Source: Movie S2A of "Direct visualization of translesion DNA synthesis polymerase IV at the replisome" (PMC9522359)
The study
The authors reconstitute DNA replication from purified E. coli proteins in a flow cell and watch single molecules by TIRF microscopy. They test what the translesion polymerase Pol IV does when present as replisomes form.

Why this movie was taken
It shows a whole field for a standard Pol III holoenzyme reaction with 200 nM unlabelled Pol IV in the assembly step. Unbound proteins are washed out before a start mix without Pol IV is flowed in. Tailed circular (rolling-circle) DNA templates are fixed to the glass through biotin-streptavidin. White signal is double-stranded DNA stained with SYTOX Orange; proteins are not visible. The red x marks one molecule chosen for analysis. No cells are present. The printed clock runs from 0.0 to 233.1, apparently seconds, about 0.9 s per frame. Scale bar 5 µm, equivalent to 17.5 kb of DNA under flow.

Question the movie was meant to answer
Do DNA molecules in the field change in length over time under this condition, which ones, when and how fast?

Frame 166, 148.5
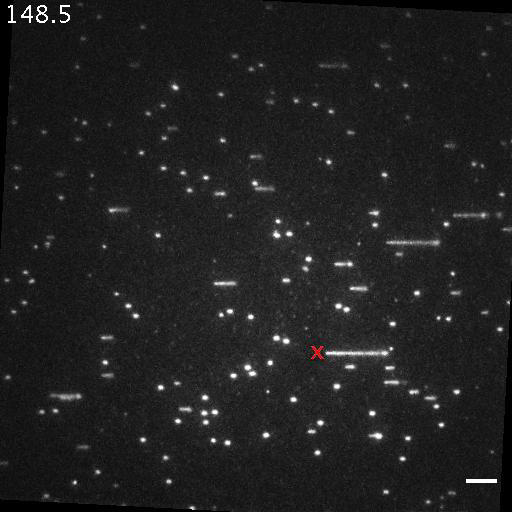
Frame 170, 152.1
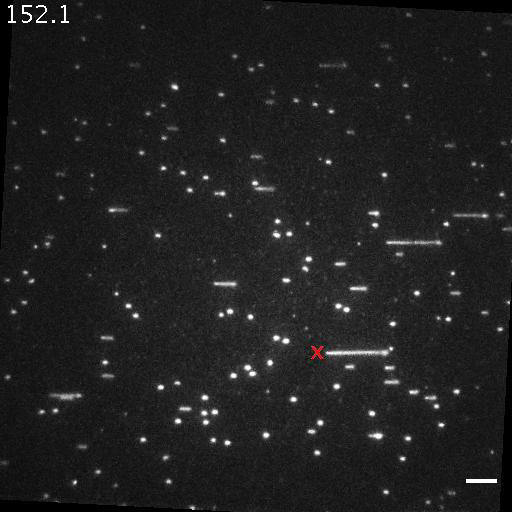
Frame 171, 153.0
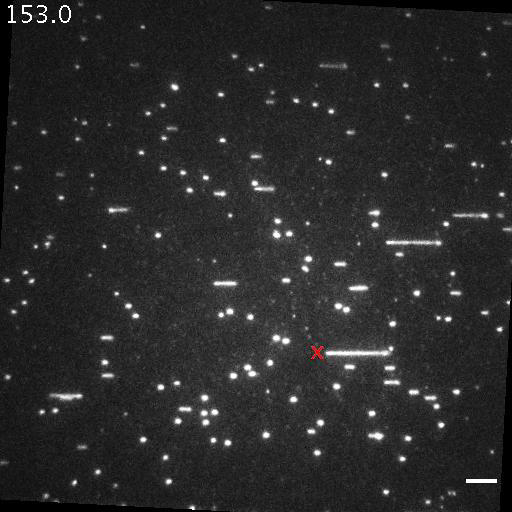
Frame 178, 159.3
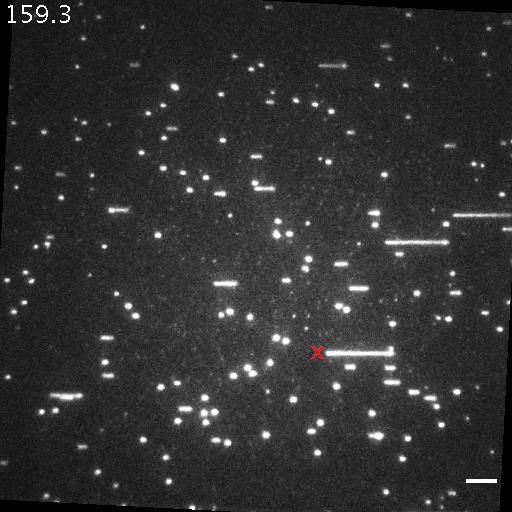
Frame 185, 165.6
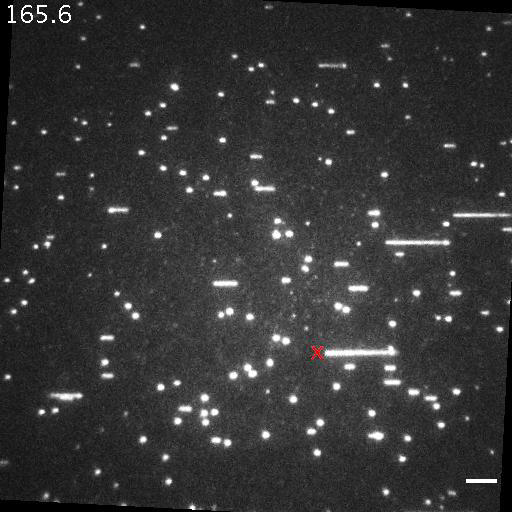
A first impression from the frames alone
The farthest product shortens, thickens at a gap edge, then fills about 12 kb of gap in one step. Seen: after 133 s the continuous body retracts by about 3 kb, its end brightens into a thick blob, and the dim gap to the distal end widens. Between 156.6 and 157.5 s the body fills the gap, the blob disappears, and the outer end moves only slightly before reaching the field edge. Inference: neither synthesis nor gap filling makes that much duplex in 0.9 s. Duplex was probably bunched, coiled or stuck, then pulled out. A dark stretch can therefore be a poor sign of single strand, and the cause of the contraction (looping, protein-bridged coil, surface sticking, recombination-like self-contact) is unexplained.

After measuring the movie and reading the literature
Bunched DNA lets go, mimicking sudden DNA growth
On one long DNA product, finished double-stranded DNA gathered for about 30 s into a bright bead and then pulled out straight within one frame, closing a dark gap with almost no change in total DNA signal, so the gap was not filled by new synthesis.

What held the bead, and whether such events need Pol IV, could not be tested; the detector was too unspecific in the no-Pol-IV field to show absence.

In this assay a DNA circle is copied at the downstream end of a flow-stretched product, and dye marks double strand. The molecule near the right edge grew until its tip slowed at x~502, about frame 130. At frames 142-144 a bright bead appeared about 20 px upstream of the tip. Over 30 s it nearly doubled while the duplex beyond it retracted about 3 kb. Total signal changed by 3%; outer loss accounts for 45% of the bead's gain and body loss for 34%. Finished duplex was being gathered.

Between frames 175 and 176 the bead collapsed and the dark gap filled. The bead window lost 3500 units, the gap gained 2400, and the total changed by 2%. Five other molecules moved 0-1 px at that step, so it is not a field-wide event. The filled gap is about 4-7 kb, not 12 kb, and the outer end did move, reaching the edge within about three frames. Total signal rose afterwards, while brightness was being changed; that part is uncertain.

In Movie S3, five candidate releases occurred on two of three molecules; three are clean. In the clearest, the contiguous end advanced 13 px, about 7 kb, in one frame, with total up 4%. The other candidates are weaker: one overlaps a fixed spot and at another the detector flagged the tip instead.

The mechanism is open. The bead here drifted 3.4 px, against one fixed snag point; two S3 beads were nearly still, which fits a surface snag. A tangle, SSB, a left-behind protein or surface contact are all possible. Not every jump involves a bead: the red-x tip jumped about 3.4 kb at frame 229 with none detected.

All six figures, Fig. S3 and the supplement text were checked; none describes beads or releases. The nearest opened paper shows reversible condensation of SSB-coated single strand. Local gathering and one-frame release of duplex in a replication reaction is what remains, a new case of a known kind. The practical point is limited: on this molecule a dark stretch closed by DNA movement, so a dark stretch alone is weak evidence of single strand awaiting synthesis. Whether published rates are affected was not tested.

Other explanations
1. Synthesis filled the gap in 0.9 s: ~2%. Against: total flat, bead lost in the same frame; 4-7 kb/s exceeds the paper's 100-1000 bp/s bursts.
2. Distal spot is another molecule: ~4%. Against: continuous trace from the anchor. For: faint extra signal (1-2 grey levels) at x~502-504 before arrival.
3. A second DNA landed as the bead: ~4%. Against: gradual growth at near-constant total; signal left into the gap.
4. Display or focus artefact: ~3%. For: brightness changes at 171-186. Against: five other molecules show no step, and release is local.
5. Gap was duplex lifted out of the TIRF field: ~10% as contributor. Not tested; bead loss already exceeds gap gain.
6. Lagging-strand trombone loop: ~5%. Against: bead 15-20 px upstream of the tip, where the paper places the replisome.
7. Surface contact holds the bead: ~45%. For: near-still beads in S3. Against: 3.4 px drift here.

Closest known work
Nearest opened: PMC4652220 (Bell, Liu, Kowalczykowski 2015; passages): SSB-coated single strand condenses reversibly by long-range contacts within one molecule, under flow in TIRF. Left as new: the signal here is duplex, in a local bead, released in one frame during a replication reaction.
PMC13276069 (passages): lagging-strand gaps seen as SSB-coated; same kind of dark gap, no pull-out of duplex in the passages found.
PMC5419744 (passages): same kind of rolling-circle assay; no bead release in the passages found.
PMC9234588 (MukBEF; abstract only, not opened): DNA compaction and sliding by an SMC, absent here.

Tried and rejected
An automatic detector recovered this event and S3 frames 97, 113, 134 and 181, with one hit in five main-movie molecules. It also gave 105 hits in 12 S1A molecules (many before DNA was extended, or on fixed neighbours), 22 in sm06 and 40 in sm08 (moving tips), so it cannot show absence without Pol IV; the earlier eye-only 'none' is withdrawn as a control result. At S3 frame 167 it flagged the tip, not the bead.
Against a simple link of jumps to beads: the red-x tip jumps 408 -> 414 px (~3.4 kb) at frame 229 with no detected bead. long204 moves 3 px at 144-145, near bead onset here, but nothing at 175-176.
Body-normalised totals and a global gain were dropped in favour of six nearby spots. A check-29 red-x crops were on the wrong row and discarded. Searches (19-21, 30-32, 36) found no report of this release; the 2017 independent-polymerases paper was not retrieved.

